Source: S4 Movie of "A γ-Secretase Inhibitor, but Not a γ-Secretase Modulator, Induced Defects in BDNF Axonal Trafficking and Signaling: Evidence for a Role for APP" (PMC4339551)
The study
The authors treat cultured embryonic rat neurons with a γ-secretase inhibitor (BMS-299897), a γ-secretase modulator or vehicle, and examine axonal transport and signalling of the growth factor BDNF. They also lower the amyloid precursor protein (APP) with siRNA to test whether it plays a part.

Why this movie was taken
It is the APP siRNA plus vehicle condition, without the inhibitor. Rat E18 hippocampal neurons grew in a microfluidic chamber, were transfected with siRNA against APP for 72 h, then given vehicle (0.1% DMSO) for 24 h. BDNF tagged with red-emitting quantum dots (QD655) was added to the distal axon chamber for 2 h; bright spots are QD-BDNF signals. The single panel shows the microgroove area, which holds axons; the axons themselves are not labelled. Rightward is retrograde, towards the cell body; leftward is anterograde. Live imaging used a 100x oil objective at 1 frame per second; the printed clock runs from 60 to 119 sec, and many file frames are repeats. No scale bar is given.

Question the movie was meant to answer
Do QD-BDNF signals move in these axons, in which direction, how fast and how steadily?

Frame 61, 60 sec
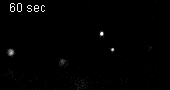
These axons carry a survival signal from their distal ends to distant cell bodies. In work on other neurons, BDNF binds TrkB receptors at the distal axon, is taken up by endocytosis and keeps signalling from the endosome. Dynein then hauls the endosome toward the soma along microtubules, whose plus ends point distally; inhibiting dynein cut retrograde QD-BDNF transport by about 80% in cortical axons (PMC9977295). Pauses lasting seconds were common for QD-BDNF in sensory axons, while reversals were rare (PMC9008462).

γ-Secretase cuts the membrane stubs left after APP is shed, so inhibiting it lets those stubs build up. Lowering APP removes that substrate, to test whether APP plays a part in any inhibitor effect on BDNF transport. With vehicle alone, this movie asks how BDNF cargo moves when APP is reduced but γ-secretase is not inhibited.

Retrograde transport has already occurred: a dim cargo crossed most of the field between about 18 and 34 sec at roughly 1.3 µm/s, passing a signal that stays put. Another cargo came in from the distal side near 46 sec and has dwelt there since. A focus change just before 60 sec sharpens the stationary signal, now the upper of two compact ones mid-field, and broadens the dwelling distal one; a dim, diffuse signal lies between. The compact signals are probably endosomes within axons, though uptake is not shown directly; the broad ones probably lie out of focus, so their size says little about the cargo. The lower compact signal is new, and one frame cannot tell whether it moves.

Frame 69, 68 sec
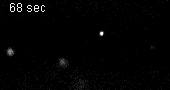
Retrograde transport is under way in at least one axon. The lower of the two compact QD-BDNF signals runs toward the cell body from 60 to 64 sec, covering about a fifth of the field. It starts slowly, then runs two to three times faster from 61 sec, as expected if dynein on a microtubule carries it, though no motor is seen. It is gone at 65 sec. Reaching the field edge would have needed another sharp acceleration, so the quantum dot may instead have blinked off or left focus; its loss does not mean the BDNF was released or degraded.

The distal signal stays put until 63 sec, slips anterogradely by about its own width by 65 sec, and is nearly back by 67 sec. The other signals barely shift, so this is not stage drift. Opposing kinesin and dynein could produce it, as could an elastic tether.

The upper compact signal stays in place, paused or stuck. Transport therefore persists in this APP-siRNA culture, but unevenly among cargoes.

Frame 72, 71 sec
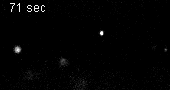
The distal QD-BDNF cargo now makes net retrograde progress. It advances about its own width toward the soma, mostly between 68 and 69 sec, then slows. Since it was nearly back by 67 sec, this takes it past its starting point, which weakens the elastic tether idea and favors dynein regaining the upper hand. Its brightening at 70-71 sec may be a focus change.

Near the soma-side edge, a compact signal appears at 69 sec beside a faint stationary one, runs retrogradely until 70 sec, then slows. It could be the cargo lost at 65 sec, but it lies only about 1.7 µm beyond where that cargo was last seen, a distance it had been covering in one second. If it is the same endosome, it must have paused for several seconds while blinked off or out of focus; a different cargo is just as possible.

A dim, diffuse signal seems to shift anterogradely from 69 to 71 sec. It could be out-of-focus kinesin-driven cargo or drifting quantum dots outside axons. The upper compact signal remains stationary.

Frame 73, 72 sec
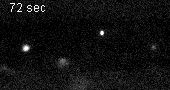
The distal QD-BDNF cargo has broken into a true retrograde run. It moves slightly more than its own width toward the soma in this single second, about as far as it gained over the previous three, with a small sideways shift that probably follows the axon's path. After the earlier reversal and slow advance, this fits dynein now pulling with little opposition, and it further weakens the tether idea.

The compact signal near the soma-side edge is gone. It was close enough to leave the field at the pace of a normal run, although it had been slowing, so blinking or defocus remains possible. The faint signal beside it persists.

The diffuse signal on the distal side may have jumped anterogradely toward the field edge. If it is the same object, it covered about three times the distal cargo's step, which favors drifting quantum dots outside axons over kinesin-driven cargo. The upper compact cargo remains paused or stuck.

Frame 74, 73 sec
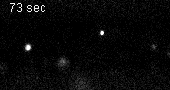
The distal QD-BDNF cargo keeps heading toward the soma, but its run has slowed sharply. It advances only about a third of its own width in this second, against more than a full width in the one before, with another slight sideways shift in the same direction, as if still following its axon. One fast step followed by a slow one is saltatory movement: dynein may have partly detached, met an obstacle or come under renewed load from kinesin, and these frames cannot separate those causes. The signal is also tighter and rounder, probably from better focus or less motion during the exposure, not a change in the endosome.

A faint signal now sits at the soma-side field edge. It could be the compact cargo missing at 72 sec, which would mean it had blinked or defocused rather than already left, but a new cargo is equally possible.

The upper compact cargo has still not moved, and the diffuse signal at the distal edge remains too weak to track reliably.

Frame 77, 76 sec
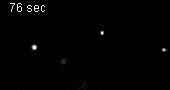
The distal QD-BDNF cargo has settled into slow, steadier retrograde transport. It covers about its own width toward the soma in three seconds, with the second and third steps slightly longer than the first. The slowdown at 73 sec was therefore not the start of a full stop; dynein probably stays engaged, but against drag or opposing motors.

At the soma side, a bright compact cargo appears at 74 sec and moves the other way, about its own width anterogradely by 76 sec, its second step longer than its first. It could be the earlier retrograde cargo reversing, with kinesin gaining the upper hand, or a different one entering. The upper cargo stays put, ruling out stage drift.

The diffuse distal signal apparently jumps far retrogradely by 74 sec, then falls partway back by 75 sec. If it is one object, such erratic movement further favors drifting quantum dots over kinesin-driven cargo. The field-wide dimming at 76 sec is an imaging change, not BDNF loss.

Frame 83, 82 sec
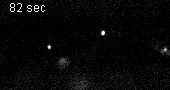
The distal QD-BDNF endosome makes its longest sustained retrograde run so far, then nearly stalls. From 76 to 82 sec it moves about 2.5 µm toward the soma, almost three times its starting width, without a visible reversal. It is fastest from 77 to 78 sec, keeps roughly half that pace until 81 sec, then hardly advances. Dynein probably stays dominant, with changing load or engagement, and this last second could start a pause. The cargo also narrows to about the size of the upper one, which supports the idea that its earlier breadth was defocus; its dimming could be quantum-dot blinking.

The soma-side cargo does not continue its anterograde movement. It wavers by less than its width beside the faint signal, so the earlier reversal was brief. At 78 and 82 sec a second signal shows at the field edge, just to one side of its line, so more than one cargo probably occupies this stretch. The upper cargo stays essentially paused or stuck.

A diffuse distal signal drifts anterogradely from 78 to 81 sec, then is lost. These more consistent steps make out-of-focus kinesin transport harder to dismiss.

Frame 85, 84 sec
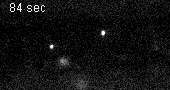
The distal QD-BDNF endosome does not pause after its near-stall; it resumes a slow creep toward the soma. It advances roughly half its own width in two seconds, with the larger step from 82 to 83 sec, well below the pace of its earlier fast step. The possible pause raised at 82 sec was therefore, at most, a brief hesitation. Dynein probably remains engaged under changing load, or reattaches quickly after letting go.

At the soma side, the compact cargo is no longer distinct at 83 sec, where only a faint streak reaches the field edge, and by 84 sec that is gone too. The streak lies about half a micrometre to one side of the compact cargo's line, where the second edge signal showed at 78 and 82 sec, so it may be that other cargo leaving. The loss of the compact cargo itself could be exit, blinking or defocus.

The upper cargo stays paused or stuck, and the two broad, diffuse signals show no clear net movement. The grainier background at 84 sec is an imaging change, not released BDNF.

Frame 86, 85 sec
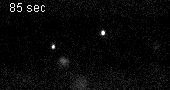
The distal QD-BDNF endosome quickens slightly on its way to the soma. It advances about 0.3 µm in this one second, more than double its step in the second before, with almost no sideways shift. That only matches its step from 82 to 83 sec and is well short of its fast step at 72 sec, but it shows that the creep after 82 sec was not a decline into a pause. Dynein probably stays engaged while opposing load varies, though the frames cannot show this directly.

The compact soma-side cargo has not reappeared, and only the faint stationary signal remains near there. Two seconds of absence does not separate a retrograde exit from a dark spell, because quantum dots can stay dark for seconds.

The upper cargo remains paused or stuck, so the distal advance is not stage drift. The broad, diffuse signals hold their positions; their fading accompanies a darker background and does not indicate BDNF loss.

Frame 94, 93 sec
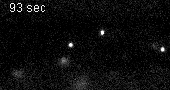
The distal QD-BDNF endosome makes another strong retrograde run, then loses momentum. It gains about 3 µm toward the soma from 85 to 93 sec. More than half of this comes between 86 and 88 sec and most of that in the first second, at just over 1 µm/s, approaching its fast step at 72 sec. It then advances at about a quarter of that pace, and slips slightly back from 92 to 93 sec. Dynein probably dominated the run before meeting more load or partly letting go; the slip is too small to establish a kinesin-driven reversal.

A compact soma-side signal shines brightly at 87 sec, is faint at 88 sec, is missing from 89 to 91 sec, and is bright again at nearly the same place at 92-93 sec. A paused cargo blinking or changing focus is therefore likelier than a retrograde exit, though a new arrival remains possible.

A diffuse distal signal jumps back and forth; if one object, it again favors drifting quantum dots. The upper cargo remains paused or stuck.

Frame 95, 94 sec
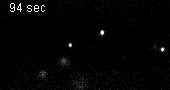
The distal QD-BDNF endosome has stopped making headway toward the soma and now looks paused. Its position changes by only a small fraction of its width, slightly anterograde again, so two such slips in a row hint at opposing kinesin or a slack hold on the microtubule, but neither is distinguishable from jitter. Its slightly smaller, dimmer spot accompanies a darker background and does not indicate lost BDNF.

The soma-side cargo holds its place for a third second, which adds support for a paused endosome that had blinked or defocused rather than left. With the upper cargo also still, all three compact signals are momentarily stationary.

Only a diffuse distal signal shifts, apparently retrogradely by about five compact-cargo widths in one second. If it is one object, it outpaced every compact run seen here several-fold or at least twofold, which favors drifting quantum dots outside axons over motor-driven cargo; one object fading as another comes into focus would look the same.

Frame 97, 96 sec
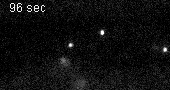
The soma-side QD-BDNF cargo leaves its pause and starts toward the cell body again. It barely moves from 94 to 95 sec, though its spot is stretched toward the soma at 95 sec, as if it began moving during that exposure, then advances about half its own width by 96 sec. This suggests an endosome that still had working motors, with dynein probably re-engaging or overcoming opposing load. The step is short, so it could yet stall.

The distal cargo remains essentially paused. It shifts retrogradely by a small fraction of its width, with slight broadening on its soma side, which offsets the earlier backward slips and suggests jitter rather than kinesin taking over. The upper cargo is still fixed, so the soma-side step is not stage drift.

The diffuse distal signal that seemed to jump by 94 sec stays near its new place at 95 sec, then fades into a brighter background. A focus excursion now looks as plausible as free drift.

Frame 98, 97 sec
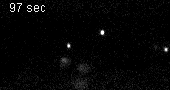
The distal QD-BDNF endosome gives back a little ground, slipping anterogradely by about half its own width in this second. Its bright core moves, not just the soma-side shoulder seen at 96 sec, and the step is larger than the slips at 93 and 94 sec. The earlier reading of mere jitter therefore looks weaker: kinesin may briefly be winning, or the endosome may be recoiling on a loose hold after dynein lets go. One step cannot separate these or establish a sustained reversal.

The soma-side cargo keeps moving toward the cell body, but its step is shorter than the last, so dynein has probably not brought it to a full run. These opposite movements, with the upper cargo still fixed, show that each endosome has its own motor balance or load.

A diffuse signal reappears on the soma side of the other broad one, supporting a focus excursion or blinking, although another quantum dot could have drifted in.

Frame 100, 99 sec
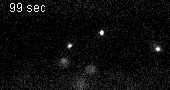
The soma-side QD-BDNF endosome abruptly reverses away from the cell body. It makes almost no headway from 97 to 98 sec, then jumps anterogradely by about two of its own widths by 99 sec, landing beside the faint stationary signal, which remains visible as a dim shoulder. Kinesin probably took over as dynein stalled or let go. Alternatively, the first cargo left or went dark as another lit up, since no intermediate position was caught.

The distal endosome does the opposite: it slips anterogradely by nearly its own width by 98 sec, then regains slightly more by 99 sec, almost reaching its 96 sec position. Its slip was therefore real but brief; dynein may have re-engaged, although recoil on an elastic hold is again possible. The upper cargo stays fixed, so neither move is stage drift.

The more soma-side diffuse signal shifts retrogradely, then partly back and sideways, favoring drifting quantum dots if it is one object.

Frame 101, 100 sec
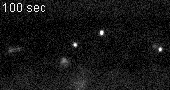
The distal QD-BDNF endosome breaks out of its back-and-forth and runs toward the soma again, advancing slightly more than its own width in this second, close to its fast steps at 72 and 86-88 sec. It passes beyond its 96 sec position, so simple recoil on an elastic hold no longer explains the recovery; dynein has probably re-engaged and is pulling with little opposition.

The soma-side cargo also turns retrograde, by about half its width. The faint stationary signal now separates from it, so that signal is not part of the moving cargo. The reversal at 99 sec, if it was one endosome, was brief. The upper cargo remains paused or stuck.

Near the distal edge, a faint streak about three compact-cargo widths long appears, tilted like an axon path. It is probably a new QD-BDNF cargo smeared by fast travel during the exposure, but one frame gives no direction. The more soma-side diffuse signal is lost, through defocus, blinking or drift.

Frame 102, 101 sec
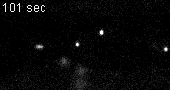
A fast QD-BDNF cargo is racing toward the soma, which settles the direction of the streak seen at 100 sec. If this is the same object, it covers about 4 µm in this second, the fastest compact-cargo step here, and lands close to the line the streak's tilt pointed along. For comparison, QD-BDNF in sensory axons averaged about 1.5 µm/s between pauses (PMC9008462). This is probably a new endosome carried by dynein with little opposition. Its smear is now shorter and brighter, so it may be slowing or coming into focus.

The soma-side cargo also speeds up, from about 0.4 to 0.9 µm per second, so its reversal at 99 sec has given way to a retrograde run. The distal cargo slows to about half a width, and the upper one stays fixed. Motor engagement or load thus probably differs among cargoes, even with APP siRNA.

The earlier argument that the diffuse signal moved too fast at 94 sec for motor transport is now weaker. The more soma-side diffuse signal reappears, consistent with focus changes or blinking.

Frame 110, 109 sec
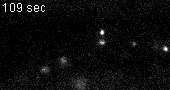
The fast QD-BDNF cargo overtakes the distal endosome on its way to the soma. It slows to about 1.5 µm/s from 101 to 102 sec, then averages about 3.5 µm/s to 104 sec, emerging as a streak ahead of the distal cargo on almost the same line. They may share an axon on separate microtubules, or lie in closely neighboring axons. It then decelerates steadily, all but stops from 107 to 108 sec and moves off again at about 0.6 µm/s by 109 sec, as if it met an obstacle or rising load, or dynein briefly let go.

The distal cargo nearly stalls from 102 to 104 sec, then runs retrogradely at about 0.7 µm/s on average, with a slow second from 106 to 107 sec, and draws level with the upper cargo at 109 sec, probably in a separate lane. The upper cargo dims and rebrightens in place.

The soma-side cargo's run at 101 sec is short-lived: it wavers, is missing at 107 and 108 sec, then returns near its old position, favoring blinking or defocus. A diffuse signal wanders retrogradely and back; another appears distally, too far away to link confidently.

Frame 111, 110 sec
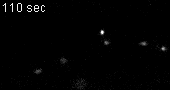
The fast QD-BDNF cargo picks up speed again toward the soma, covering about 1.6 µm in this second, more than double its step in the second before. Its spot is stretched along the direction of travel, as expected from movement during the exposure. Its near-stop at 107-108 sec was therefore brief; dynein probably re-engaged or shed the opposing load.

The distal endosome keeps running at about one width per second and now lies on the soma side of the upper cargo, which has not moved. Passing without visibly slowing or dragging it supports separate lanes.

The soma-side cargo slips anterogradely by about half its width, too little to establish a kinesin-driven reversal.

The most distal diffuse signal shifts anterogradely by about one and a half compact-cargo widths and is elongated roughly along that path, so out-of-focus kinesin-driven transport is possible, as is drift. The other diffuse signals hold position; their dimming accompanies a darker background, not BDNF loss.

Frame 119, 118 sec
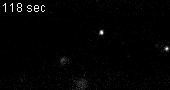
The distal QD-BDNF endosome makes its longest, fastest retrograde run yet, as expected of dynein pulling with little opposition. From 110 to 114 sec it averages about 1.4 µm/s, then jumps about 2.5 µm by 115 sec, dimming and broadening, probably from defocus or blur. At 116 sec it is compact again and draws level with the soma-side cargo on a separate line. Only a spot on its line touches the field edge at 117 sec, and by 118 sec it is gone, so exit is likely. Its earlier stalls were therefore pauses in a working cargo, even with APP siRNA.

The fast cargo is probably the blurred signal beside the soma-side cargo at 111 sec, about 3 µm on. An edge spot on nearly the same line at 112 sec fits its exit. Another edge spot at 113 sec lies off that line, where edge signals showed at 78 and 83 sec, and is probably a different cargo.

The soma-side cargo steps back about one width at 114 sec, returns by 115 sec, and moves about 0.5 µm retrogradely from 117 to 118 sec, suggesting balanced motors or a loose hold. The upper cargo remains fixed.

The most distal diffuse signal shifts further anterogradely at 111 sec, then is lost, so kinesin transport remains possible.

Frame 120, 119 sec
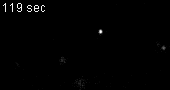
The soma-side QD-BDNF endosome gives back its recent retrograde creep, slipping away from the cell body by about two-thirds of its width. Part of this is not transport: the upper cargo and both diffuse signals shift slightly the same way, as in a small stage or sample movement. Allowing for that leaves a backward step of just under half a width, so dynein has probably lost its brief advantage or the endosome is recoiling on a loose hold. Its dimming exceeds that of the upper cargo, so blinking or defocus may add to the darker background; it does not show BDNF loss.

No distal or fast cargo reappears, which fits their probable exits. A very faint distal signal is too weak to track.

By the end, the clear long runs have been retrograde, with pauses and short reversals, while the upper cargo never moved independently. APP-siRNA axons can thus still transport BDNF, but comparing efficiency requires controls.

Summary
BDNF taken up at axon tips is thought to signal from endosomes that dynein carries to the soma. Here, in APP-siRNA axons with vehicle, QD-BDNF cargoes behaved very differently from one another.

A dim cargo crossed the field retrogradely between about 18 and 34 sec. Another compact cargo ran retrogradely at 60-64 sec, then vanished. The distal cargo entered near 46 sec and dwelt, slipped back at 63-65 sec, then advanced in bursts (69, 72, 77-78, 86-88 sec). It stalled and wavered at 92-99 sec, restarted at 100 sec, and after a long run probably left near 117 sec. A faster cargo appeared at 100 sec, overtook it by 104 sec, nearly stopped at 107-108 sec and probably left near 112 sec. The soma-side cargo mostly dwelt in place with short moves both ways, while the upper cargo never moved independently.

Such stop-and-go movement fits dynein working against changing load, kinesin or tethers, but no motors were imaged. Blinking and defocus interrupted several tracks, and the diffuse signals may not be axonal cargo.

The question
The movie answers this largely. QD-BDNF signals do move, and every clear long run is retrograde. The distal cargo's progress from the distal edge to mid-axon in the 60, 76, 94 and 100 sec frames shows this best.

The opening frame carries a 5 µm scale bar, so speeds can be given. The distal cargo averages about 0.5 µm/s from 60 to 117 sec, ranging from no headway (94 sec) to about 1.4 µm/s (110-114 sec). The faster cargo averages about 2 µm/s, with about 3.5 µm/s at 102-104 sec. QD-BDNF in sensory axons averaged about 1.0 µm/s overall and 1.5 µm/s between pauses (PMC9008462). Anterograde moves are short and uncertain. The upper signal holds its place for the whole two minutes.

In this study's vehicle movie, cargoes also make stop-and-go retrograde runs. In the inhibitor plus control-siRNA movie the tracked cargoes mostly wander without a net run, and with inhibitor plus APP siRNA one clear run appears among wandering ones. These are single fields with few cargoes and no control-siRNA plus vehicle movie, so they cannot establish what lowering APP does, and APP loss itself is not shown.

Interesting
1. The fast cargo overtook the distal one on almost the same line (102-104 sec). BDNF endosomes may differ in load, adaptors or obstacles, or use separate microtubules. Motor number is a weaker explanation, because endosome speed in axons was found to be a poor guide to how many dyneins pull (PMC4674899). The passing is clear; a shared axon is not. Axon membrane labelling with two-color quantum dots, plus force or stall measurements, would test it.

2. The soma-side cargo kept dwelling and wavering in one short stretch (74-119 sec). The neighboring faint signal, which I called stationary, ends about 1 µm nearer the soma if it is one object, so it is no fixed landmark. Other signals flicker at the field edge just to one side (73, 78, 83, 113 sec), so several cargoes may gather there. The stretch could be a microtubule end, an organelle obstacle or a docking site. I have low to moderate confidence, because blinking breaks the track. Microtubule plus-end, mitochondrial and actin labels would help.

3. The upper cargo stayed immobile while others passed. It could be a docked signaling endosome, a degradative compartment or a dot stuck outside the axon. Immobility is clear; identity is unknown. LysoTracker, active TrkB and surface quenching could distinguish these.

